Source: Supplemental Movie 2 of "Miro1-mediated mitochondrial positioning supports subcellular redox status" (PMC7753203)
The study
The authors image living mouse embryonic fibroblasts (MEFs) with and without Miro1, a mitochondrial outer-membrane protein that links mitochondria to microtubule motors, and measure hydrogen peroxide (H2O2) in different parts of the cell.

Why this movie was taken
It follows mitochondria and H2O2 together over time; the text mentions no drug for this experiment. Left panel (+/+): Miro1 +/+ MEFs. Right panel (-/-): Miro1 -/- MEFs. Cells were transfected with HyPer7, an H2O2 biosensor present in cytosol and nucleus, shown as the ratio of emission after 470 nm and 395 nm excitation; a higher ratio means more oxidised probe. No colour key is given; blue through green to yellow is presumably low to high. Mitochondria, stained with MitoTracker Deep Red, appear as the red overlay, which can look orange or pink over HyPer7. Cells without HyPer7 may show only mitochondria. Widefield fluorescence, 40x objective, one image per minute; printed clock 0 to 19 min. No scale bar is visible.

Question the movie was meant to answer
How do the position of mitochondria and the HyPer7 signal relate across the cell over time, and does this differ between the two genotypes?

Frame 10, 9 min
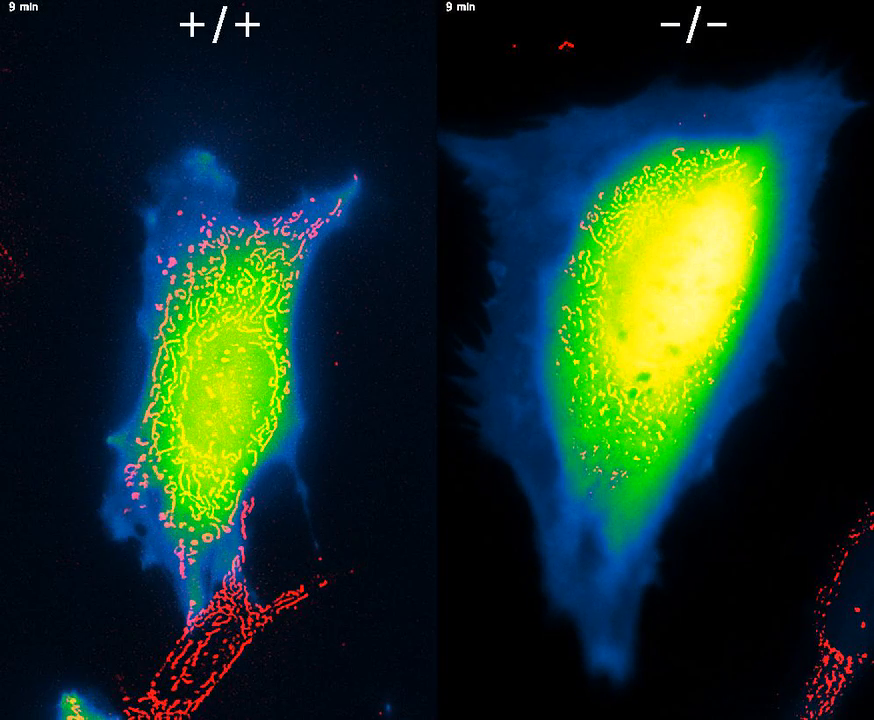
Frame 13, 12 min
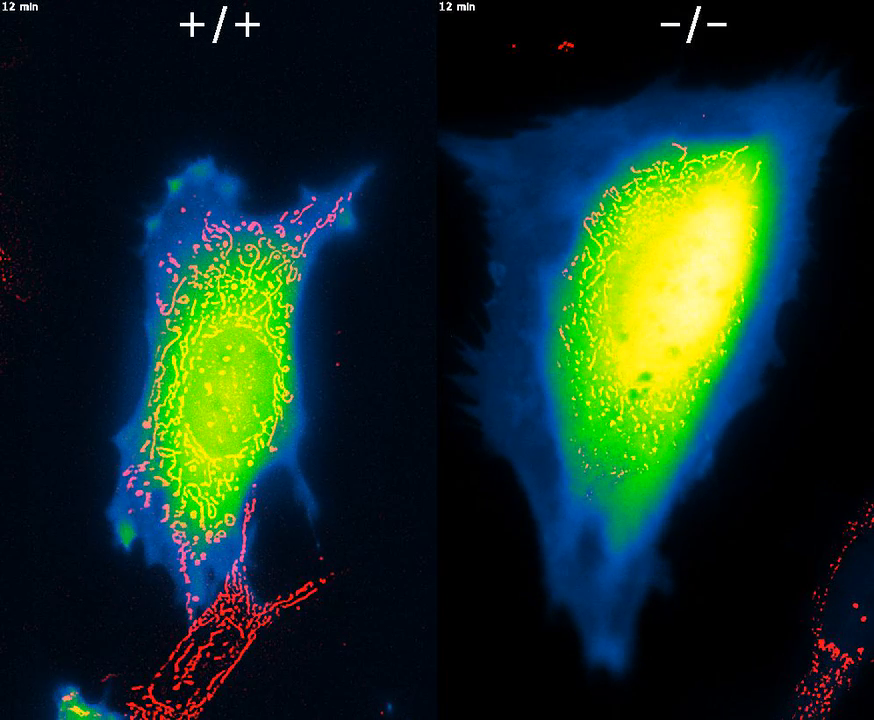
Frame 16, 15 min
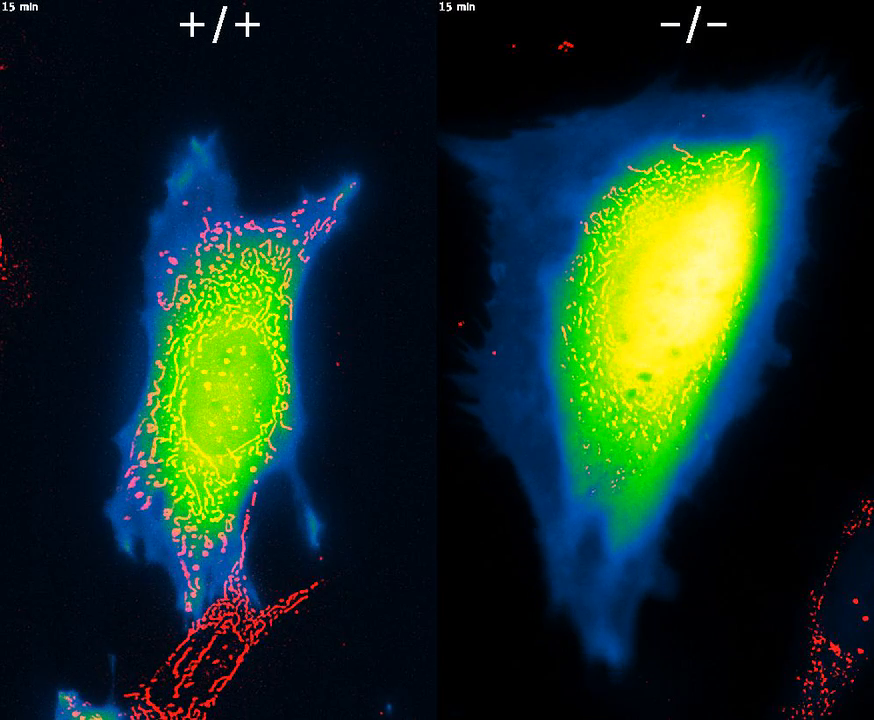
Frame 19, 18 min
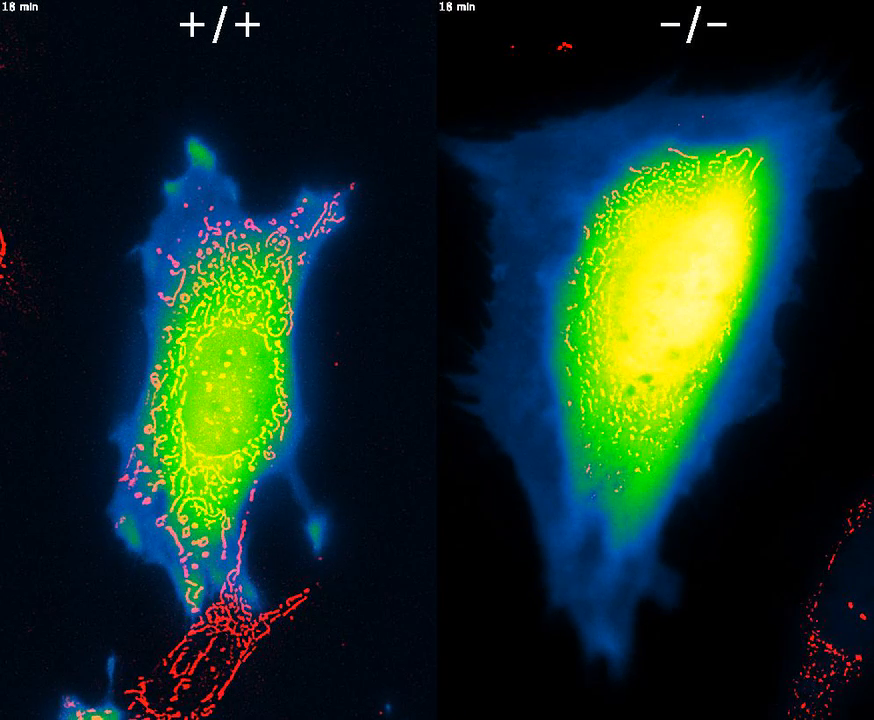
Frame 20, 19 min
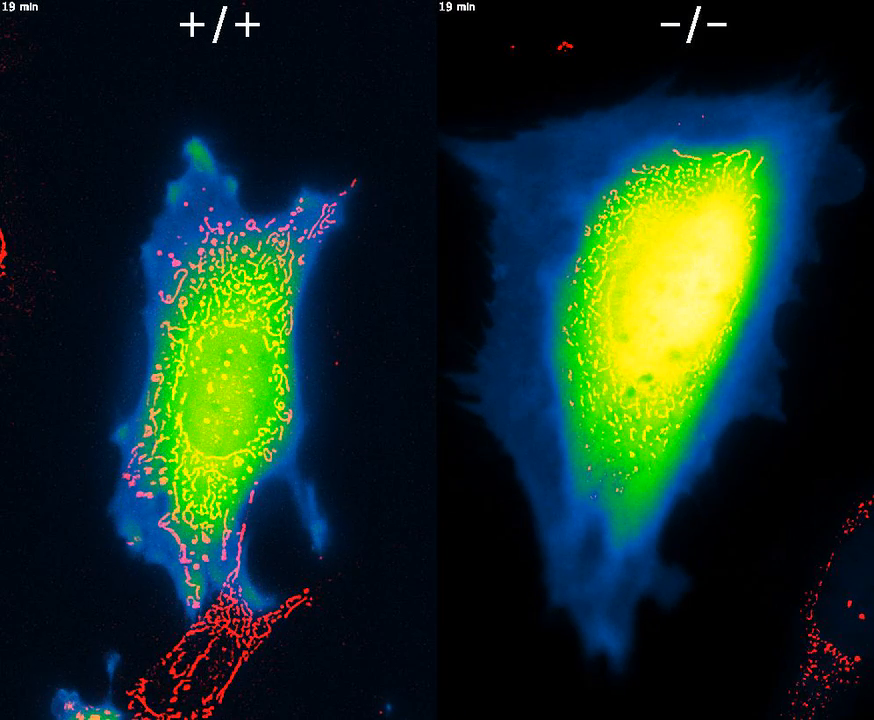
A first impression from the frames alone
Mitochondria in the HyPer7-expressing +/+ cell shift from long tubules toward rings, loops and short pieces, while the untransfected neighbour stays largely tubular. Seen in frames: early tubules below the nucleus are mostly elongated. From about 9-10 min several closed rings appear at the lower edge of the network, and more loops and round bodies are present there and in the left flank to the end. The neighbour, in the same field and under the same light, keeps mostly long tubules. Established: ring or donut mitochondria form under oxidative stress, uncoupling, or loss of microtubule tethering. Inference: the cell may be responding to light made more damaging by the excited probe, or peripheral tubules may be losing tension and curling. The nuclear HyPer7 ratio falls rather than rises during the same period, so mitochondrial stress, if real, is not reported as bulk oxidation. The movie may therefore not show a steady state. The notes compare tubule length only at the start.

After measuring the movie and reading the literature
Mitochondria in one cell rounded up while filmed
In 1 normal mouse cell filmed for 19 minutes with no drug, mitochondria at the lower edge shifted from mostly short tubes towards dots, hooks and a few ring-like bodies; why is not known.

The limits come first. This is one cell of each kind. The +/+ HyPer7 cell changes (1 of 1); the untransfected neighbour and the Miro1 -/- cell do not (0 of 1 each). The other movie has no mitochondrial channel. No test of cause can be run.

Within that one cell, part of the observation holds. At the lower edge and tail base, compact round mitochondria go from 5 of 85 objects in frames 1-8 to 47 of 175 in frames 10-20, with the same direction at three thresholds. Below the nucleus, pieces become more numerous and shorter while their summed length hardly changes. A hairpin in frame 9 gives way to a ring-like body in frame 10, followed by hooks and a tailed loop.

Other parts fail. Strict isolated rings are never more than two in a frame, and the left flank shows none in 20 frames. A looser ring detector shows no lasting step. Because the region was picked after viewing, I compared same-sized windows: at the middle threshold only the two overlapping lower windows of 24 rise by more than 0.10, against 0 of 4 in the neighbour and 0 of 13 in the -/- cell. At other thresholds this is less clean, and the timing test reaches p=0.05 at best. The whole cell also rises slightly, 18% to 23%, so the change is strongest at the lower edge rather than confined to it.

Ring topology is uncertain. The overlay is top-hat filtered, which can hollow a flat body of this size in simulation, and in MEFs most ring-like mitochondria after uncoupling are indented spheroids.

The cause is untested. Light stress is plausible, since red dyes under light reshape fibroblast mitochondria and each minute brought three excitations. Yet most of the effect sits at one edge, and the nuclear probe colour moves towards reduced. Reshaping of the edge is a rival, with weak support. Neither transfection nor Miro1 can be credited: the neighbour is far brighter in the raw dye panel, and the -/- overlay fades.

The paper does not report the change in the text read, but seems to print both states of this cell, tubular in Supplementary Fig. 3 and dotted in Fig. 4A. What is left is a caution: this one cell was probably not at steady state in mitochondrial shape. Raw images of many cells at low light would settle it.

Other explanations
1. Local loss of tension or tethering as the edge reshapes, about 0.25. For: strongest at the lower edge; lamella area there grows from about 5,200 to 7,000 px by frame 7, before the rise. Against: correlation with compact fraction only 0.44, p 0.05, between two rising series; tail width at fixed rows shows no trend; green-zone edge rho 0.04. Microtubules not imaged.
2. Ordinary shape turnover or movement of round mitochondria into the region, about 0.2. For: 6-20 objects a frame, 1 cell, timing p no better than 0.05. Against: the fraction stays raised in most of frames 10-20.
3. Filter or focus artefact, about 0.1 for the whole finding and about 0.5 for ring topology. The overlay is top-hat filtered. In simulation a flat 1.5-1.9 um disc hollows with small filters (centre/max 0.00-0.13 at radii 2-3 px), a sphere much less (0.57-1.0). Against: hooks and tailed loops; steady sharpness.
4. HyPer7 expression makes the cell light-sensitive, about 0.04. For: 1 of 1 transfected +/+ cell changes, 0 of 1 neighbour. Against: 1 against 1; the transfected -/- cell does not change; the neighbour is far brighter in the raw dye panel, so unmatched.
5. Miro1-dependent calcium-triggered shape transition, about 0.01-0.03. For: 0 of 1 -/- cell. Against: its mitochondria start short, overlay fades, display saturates; calcium not measured.

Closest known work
Nearest opened: PMC5762872 (read in part): in MEFs and HeLa cells CCCP makes tubular mitochondria spherical and ring-like within 10 min; most ring forms have no true hole; no fission needed. Same: MEFs, tube to ring-like body in minutes. Differs: uncoupler, most mitochondria; here no drug, mainly one region.
PMC11853634 (read in part): light on red mitochondrial dyes gives a reversible pearl-necklace shape in fibroblasts, widefield included. Differs: pearls, fission-restricted cells; MitoTracker Deep Red was not among the dyes in the passages read.
PMC6798875 (read in part): describes Nemani 2018, Miro1-linked calcium-induced shape transition in embryonic fibroblasts; Nemani itself (PMC5973819) was not available.
PMC10008531 (abstract only): cytoskeleton and mitochondrial shape.
Left as new: only an unremarked instance, in 1 untreated cell, of a known kind of change. Two searches for classic donut papers missed them, so the literature check is incomplete.

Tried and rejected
My first report called the change local; the whole-cell count (18% to 23%) shows a weaker cell-wide rise, so I narrowed this to "strongest at the lower edge". First threshold missed much of the yellow area. Permissive ring template scored gaps in every cell. Hole counts in merged networks count crossings and show no firm trend. Left-flank change not supported. Link to the green-zone edge: rho 0.04. Added now: post hoc window test, circular-shift test and pooled counts at 3 thresholds.

